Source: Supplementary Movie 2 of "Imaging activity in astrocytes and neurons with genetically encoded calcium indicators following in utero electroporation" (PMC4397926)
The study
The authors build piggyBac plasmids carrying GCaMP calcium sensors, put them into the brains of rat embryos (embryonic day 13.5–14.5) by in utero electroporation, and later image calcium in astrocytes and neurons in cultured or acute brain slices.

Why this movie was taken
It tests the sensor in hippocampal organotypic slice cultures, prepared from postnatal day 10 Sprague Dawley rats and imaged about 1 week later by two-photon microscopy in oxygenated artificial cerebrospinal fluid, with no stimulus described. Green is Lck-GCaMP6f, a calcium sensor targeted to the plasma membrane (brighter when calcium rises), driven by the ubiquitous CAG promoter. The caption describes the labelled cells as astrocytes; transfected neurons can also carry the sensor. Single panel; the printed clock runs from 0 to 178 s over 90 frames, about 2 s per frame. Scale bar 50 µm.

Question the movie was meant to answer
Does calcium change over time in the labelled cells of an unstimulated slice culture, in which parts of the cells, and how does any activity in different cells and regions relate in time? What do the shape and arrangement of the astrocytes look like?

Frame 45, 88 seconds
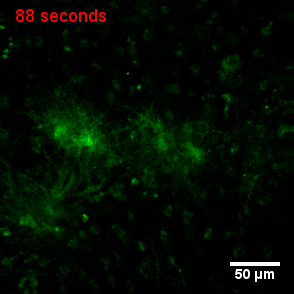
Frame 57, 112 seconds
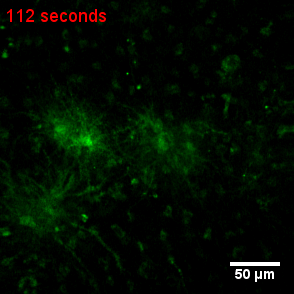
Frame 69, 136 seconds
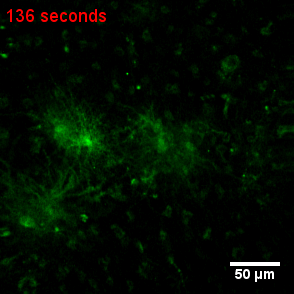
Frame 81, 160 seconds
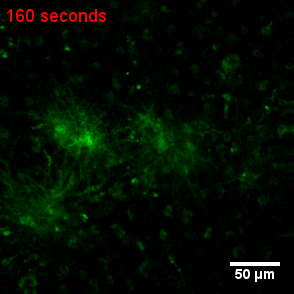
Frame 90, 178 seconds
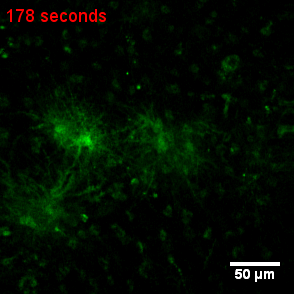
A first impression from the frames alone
Large calcium events stop cell by cell across the slice, leaving only small branch events. Seen: the feathery cell has no whole-cell rise after 80 s. The outer centre's last strong flare is at 96 s and the nearer central core's at 98 s. The central spot last flares at 114 s, the rounded patch at 130 s and the farther core at 144 s. After that only short branch and patch events remain. Known: whole-cell surges depend strongly on IP3-driven release, while small process events can use membrane entry or local stores. Inference: a slow common change (waning network input, store depletion, light dose, or a change in the bath) may reach each cell's threshold at a different time. Independent random lulls seem less likely when several cells quieten in one movie, but a single 3-minute recording cannot exclude them.

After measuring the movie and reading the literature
Astrocyte calcium surges fade during a three-minute recording
In one slice culture, calcium activity fell in all four areas of star-shaped brain support cells measured over three minutes, but large surges did not all stop, the stopping order depended on the threshold used, and the cause was not tested.

What could not be tested comes first: there is one culture movie, three minutes long, with no dark interval, neuronal recording, blocker or store test. Cause is therefore open.

Calcium activity did fall. All 4 of 4 astrocyte territories were less active after 80 s, between two- and tenfold. The joint fall exceeds what shifted traces give (p = 0.001; 0.0008-0.015 with each territory left out), although the test was chosen after seeing the data, and a block version on ROI traces gave only 0.02-0.03. Static structures, alignment and sharpness did not change, so this is not an optical effect.

Three parts of the finding do not hold. First, large events did not all stop: 13 site events above 0.5 dF/F0 followed 80 s, against 31 before; 2 of 8 sites had none and 3 of 8 were essentially unchanged. The rounded patch had its largest event at 130 s. Second, the stopping order depends on threshold: the nearer core's "flare" at 98 s is below the authors' own event threshold, and its last strong event was at 68 s. The territories do fall at staggered times, but with best steps between about 40 and 72 s. Third, large events were not selectively lost. Shrinking early events to 0.4 of their size reproduces the late counts at three thresholds, so amplitude in general fell.

The best reading is a spell of high activity waning after the recording began. A shared slow influence is plausible, about even odds. Against it, territories were not synchronised above chance beforehand (r = 0.08, p = 0.15), and background outside the astrocytes did not follow activity. Independent lulls remain a strong rival: astrocyte spiking can be Poisson-like, and Movie 3's two astrocytes fall and partly recover. Neither acute-slice movie shows a significant step (p = 0.31 and 0.16). A rising calcium floor at several active sites keeps light dose or calcium load open.

The source paper plots the fading for the central cells: Figure 4B is this recording, with soma events early and little late, though two process traces stay active late. The passages read do not remark on it; the authors mention possible oscillating network activity, and their culture neuron in Figure 4F shows bursts about a minute apart. What is left as new is small: the fall extends beyond the plotted cluster. A real, ordinary observation from one movie.

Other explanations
1) Independent lulls (about 0.35). For: only 4 territories; synchrony not above chance; spontaneous astrocyte spiking reported as Poisson-like (PMC2917103); Movie 3 falls and partly recovers. Against: step test p = 0.001 and robust to leaving out any territory.
2) Light dose or calcium load (about 0.2 as contributor). For: steady fall from early in the record; floor rises at several active sites while static pixels do not. Against: no bleaching, Movie 1 shows no fall, floor rise is mostly early and small in patch. Laser power not found in the passages read.
3) Store depletion (about 0.1). For: feathery cell goes silent after six large events. Against: patch's largest event is at 130 s; the loss is not selective for large events. Not measured.
4) Drift, bleaching, rescaling (below 0.05): checks against.
5) Bath or temperature: untestable.
Figures overlap because causes can co-occur.

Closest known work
Nearest: the source PMC4397926 (opened), Figure 4B, same recording, fading visible but unremarked in the passages read. Left as new: the fall also covers the feathery cell, pair and right cell, with a rising floor at several sites.
PMC4471369 (opened in passages): synchronised astrocyte episodes with seizure-like events in low-magnesium rat hippocampal slices. Same: shared active spells. Differs: acute, induced, with field recording, synchrony strong.
PMC2917103 (opened in passages): random, Poisson-like astrocyte spikes in culture. Same: irregular gaps. Differs: single cells, no joint decline.
PMC387267 (opened in passages): in vivo astrocyte surges grow with neuronal population bursting. Differs: in vivo, disinhibited.
PMC2854117 (opened in passages): astrocyte calcium in focal seizures; no matching decline seen in those passages.
PMC5360724 and PMC8857908 (opened in passages): nothing found there on laser-driven loss of astrocyte events.
No paper found on progressive silencing within a recording in 9 searches.

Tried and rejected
Drift, focus, bleaching, rescaling: none found. Regular population rhythm: autocorrelation weak, 0.17 at 10 s and 0.23 at 26-28 s. Synchrony between territories before the fall: not above chance, p = 0.15. Field background as network proxy: does not follow activity. Selective loss of large events: explained by uniform scaling. Clean order of cessation: threshold dependent. My first permutation script crashed and was rerun. Shifting ROIs as four neighbourhood blocks gave a weaker p, 0.02-0.03, than territory areas, 0.001.

